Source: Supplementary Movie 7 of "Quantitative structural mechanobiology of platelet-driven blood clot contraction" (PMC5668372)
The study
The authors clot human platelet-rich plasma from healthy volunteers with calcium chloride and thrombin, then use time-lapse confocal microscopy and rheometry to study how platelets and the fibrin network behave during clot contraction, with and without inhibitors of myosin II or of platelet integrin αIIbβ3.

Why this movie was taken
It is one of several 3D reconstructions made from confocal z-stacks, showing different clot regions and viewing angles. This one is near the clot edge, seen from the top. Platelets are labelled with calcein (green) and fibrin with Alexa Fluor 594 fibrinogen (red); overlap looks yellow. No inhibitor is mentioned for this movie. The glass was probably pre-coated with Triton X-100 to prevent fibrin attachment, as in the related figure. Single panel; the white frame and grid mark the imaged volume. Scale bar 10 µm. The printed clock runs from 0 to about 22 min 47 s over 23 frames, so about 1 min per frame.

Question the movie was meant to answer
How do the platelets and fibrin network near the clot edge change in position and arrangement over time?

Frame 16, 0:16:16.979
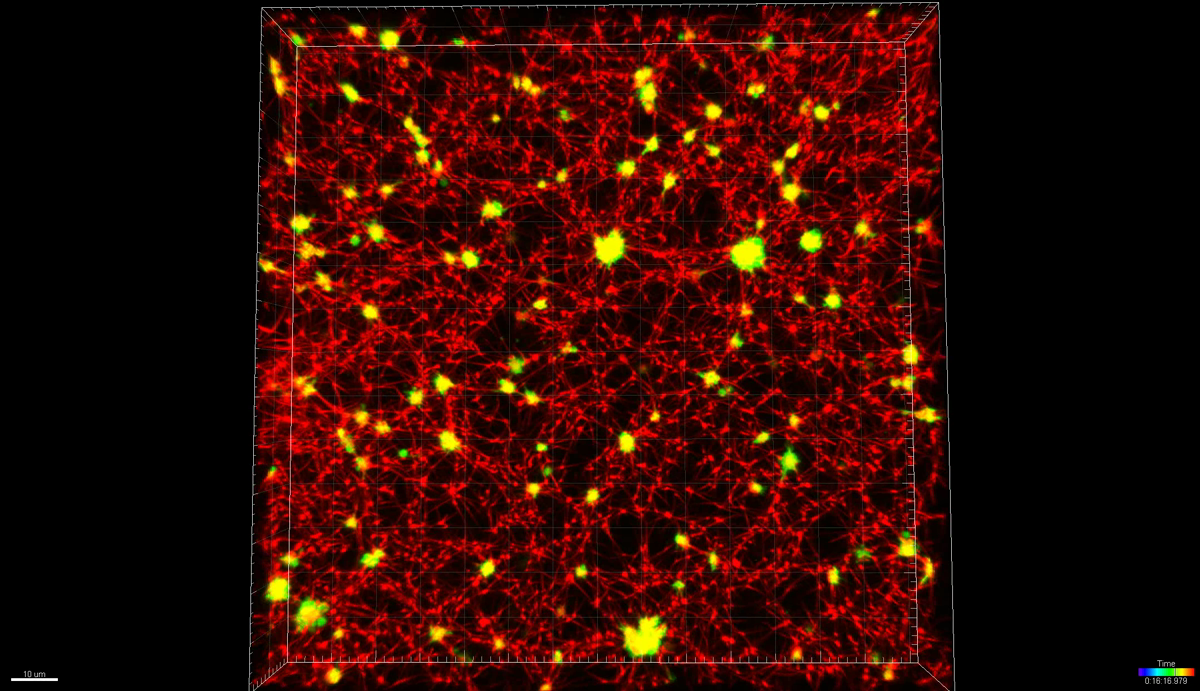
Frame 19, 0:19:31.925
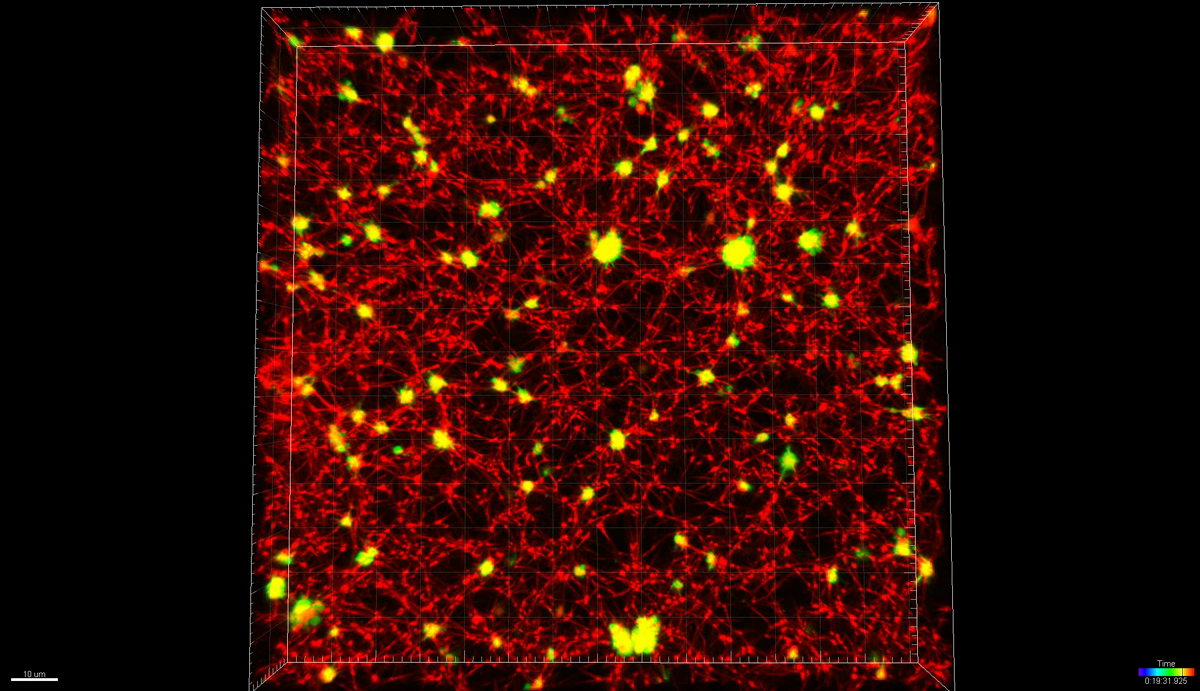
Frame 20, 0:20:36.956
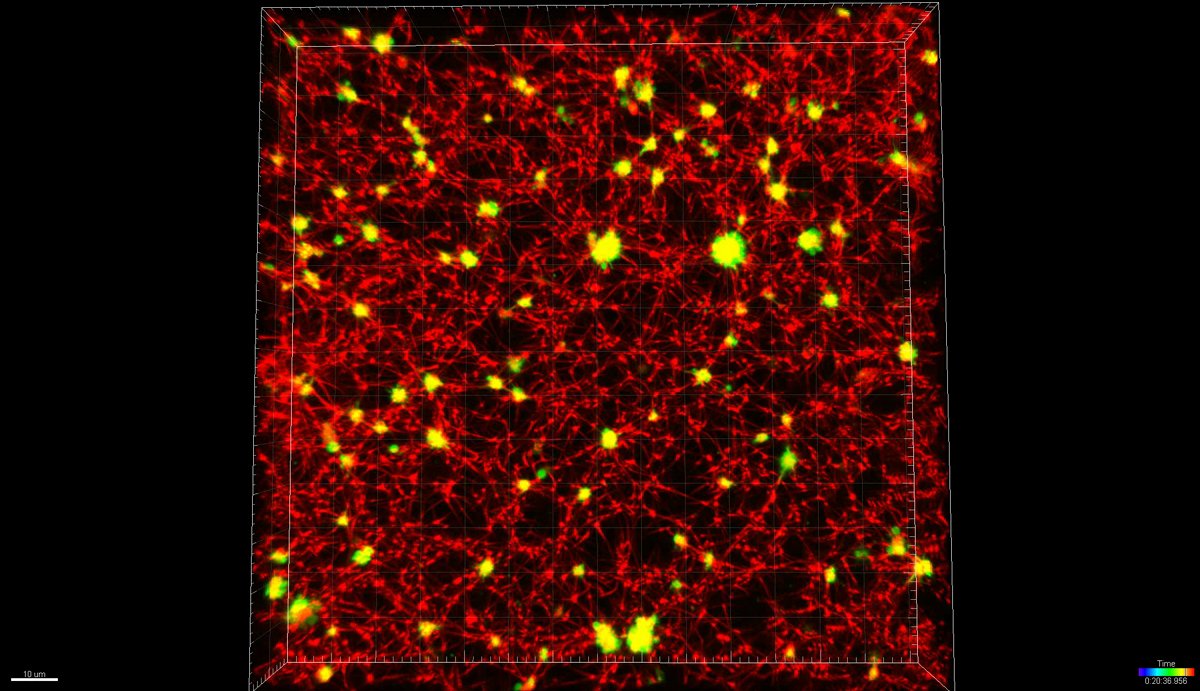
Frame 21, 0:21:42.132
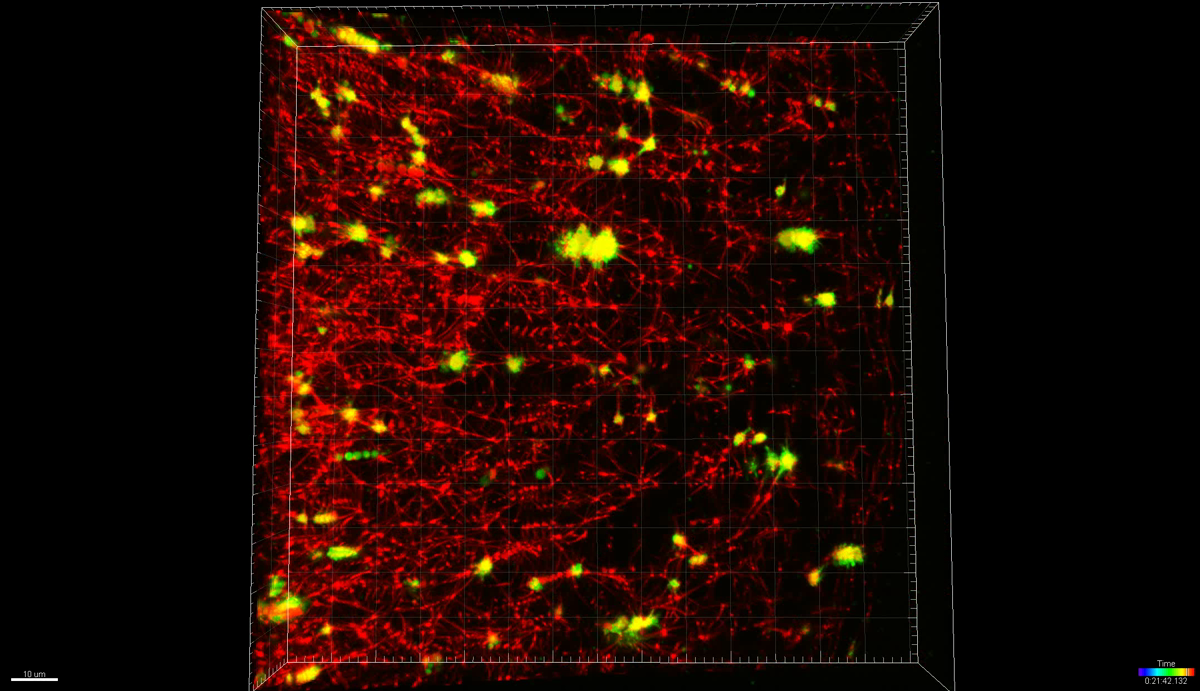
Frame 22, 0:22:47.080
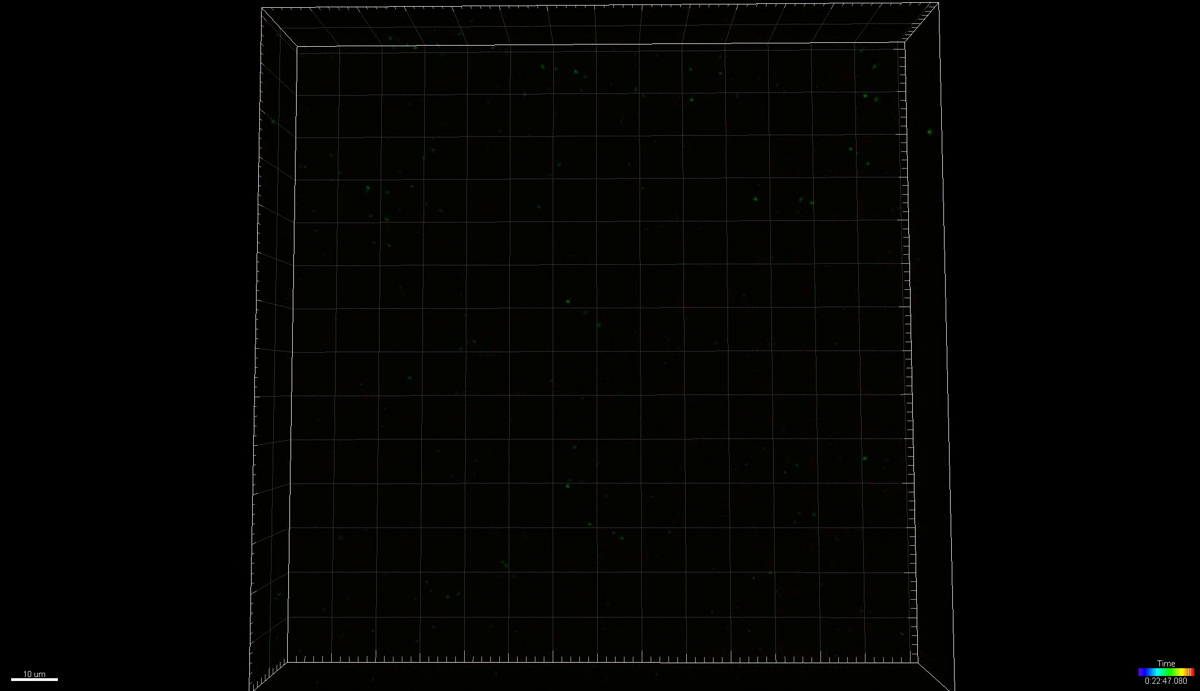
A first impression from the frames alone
Slow creep of the clot turns into sudden retraction, like delayed failure under internally generated load. Seen: platelets creep by about 1-2.5 µm per three-minute interval around frames 16-19, move about as far in one minute by frame 20, leave a partly emptied field with fibers drawn toward the dense margin in frame 21, and are gone in frame 22. Known: platelets load fibrin through αIIbβ3 and myosin II. Inference: tension stored by platelets is released when a last set of adhesions or fibers fails, so the retraction speed reflects attachment failure more than platelet pulling rate. The acceleration before failure could be a measurable precursor. A pull or detachment starting outside the field is an alternative.

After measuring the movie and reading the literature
A stuck, contracting clot suddenly lets go
In this one filmed clot, the layer next to the glass stayed almost still while the clot above it leaned over faster and faster for about seven minutes, and then the whole 140 µm field was swept clear within about two minutes.

This rests on one event in one clot. The tests that would settle its cause (inhibitors, graded adhesion, force, fast imaging, a view of the edge) cannot be run here, and the one independent edge clot does not repeat the abrupt loss.

A freely shrinking clot should slide over the glass. This one did not. Calibrating the top and side renderings gave platelet positions in three dimensions. From frame 10 to 20, 20 platelets within 5 µm of the floor moved a median 0.7 µm and 8 above 15 µm moved 4.4 µm; across 51, displacement rose with height and did not depend on position across the field. The field behaved as a layer held below and pulled sideways, although the related figure describes glass treated to prevent attachment.

Shearing fell from 0.06 per frame to almost nothing by frames 6-13, then climbed about tenfold to 0.06 at frame 20. The floor crept too, reaching 0.23 µm per frame. Frame 21 caught the release: one cell is drawn as a chain of discs and fibres as ladders, so objects moved while successive planes were read. The slanted clot is thus largely a record of motion during the scan, and 'upper layers yield first' is not secure for that frame. Of 15 trackable near-floor platelets, 13 were within 0.7 µm of their old places; above 10 µm, 3 of 8 had moved 4-7 µm and 5 had not. One frame later essentially no fibrin was left, which favours parting at the glass, by inference.

The observation is confirmed; the interpretation is partly supported. Lost attachment is the best account of the jump, since the paper's average stress and speed curves, from other clots, show no late surge. Strict delayed failure is weaker: load was neither constant nor measured, an exponential fits the late rise slightly better than the predicted divergence, and a peel front approaching from outside the view could give the same acceleration. In Movies 10-11 the floor also lagged the top and the right side sped up, yet the edge retreated gradually. Acceleration is therefore not shown to be a warning of abrupt failure.

The paper reports fast edges up to 0.23 µm/s with a free-clot model and shows this event in Movies 7-9 without, in the parts read, describing a stuck floor or abrupt release. The nearest opened paper on failure is a gel-creep model (PMC10933735); what is left as new is one depth-resolved record in a self-loaded clot.

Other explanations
1. Ordinary arrival of the clot edge, as the paper describes (speeds up to 0.23 µm/s). FOR: in the second clot the right side speeds up before the edge arrives. AGAINST as a full account: that edge retreats over many frames, here the field clears within two stacks at an inferred >=2 µm/s. As cause of the acceleration (peel front approaching from outside the view) about 50%; as the whole account about 25%.

2. Stage, focus or chamber disturbance. AGAINST: the floor stays while upper layers shear, and acceleration begins about 7 min earlier. FOR: no acquisition log; a fluid disturbance striking a loosening clot in the last minute cannot be excluded. About 10%.

3. Rendering or splice artefact. AGAINST: three views agree and clock times are regular, but all come from one acquisition. The wedge SHAPE is largely scan-time distortion (about 75%); the loss is real. As a full account <3%.

4. Faster platelet pulling. AGAINST: Figs 4f and 5c, from other clots. About 15% as main cause of the acceleration.

5. Tearing within the clot above the glass. AGAINST: essentially no red residue in frame 22, though display scaling could hide a thin film. About 10%.

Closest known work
NEAREST OPENED: PMC10933735 (passages): gels under constant load creep with shear rate falling, reaching a minimum, then diverging as 1/(tf-t) at failure. Same order of stages; differs as a model of a passive gel under an outside load, and the 1/(tf-t) form is not favoured here.
PMC5668372 (source, opened): same movie; reports the fast edge, not the pinned floor, shear build-up or abrupt release.
PMC10449797 (passages opened): later clot-contraction model and confocal work on Triton-coated glass; faster edges, no clot-glass detachment in passages found.
PMC7998474 (passages opened): clots retracting freely or between holders; no timed detachment in passages found.
PMC11349534 (abstract opening only): adhesion strength of thrombus on device materials.
PMC12520524 (abstract opening only): fatigue rupture of fibrin clots under cyclic loading.
PMC5067607 (abstract opening only): boundary attachment steers contraction of active gels.
LEFT AS NEW: one depth-resolved record of a self-loaded clot shearing over a near-fixed base and then leaving abruptly. Eight searches of open titles and abstracts found no match; that is weak evidence of absence.

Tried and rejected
- Global image shift: mixes depths and fails at frame 21; replaced by tracking and triangulation.
- Frame-21 wedge as true clot shape: weakened by disc chain and ladders.
- Automatic disc spacing gave uneven peaks (11, 17, 8 px; one likely missed), so about 2 µm is an eye reading.
- Finite-time-singularity fit: not better than exponential.
- Frame 20-21 matching above 10 µm: 5 of 8 did not show leftward motion beyond 1 µm; mislinks or cells scanned before moving, not resolved.
- First edge tracing hit the drawn box, redone.
- First depth bands for Movie 11 missed the floor; corrected: its floor also moves less than its top over most of the left and centre before the edge nears, so depth-dependent shear alone does not predict sudden loss. Right-hand values rest on few cells.

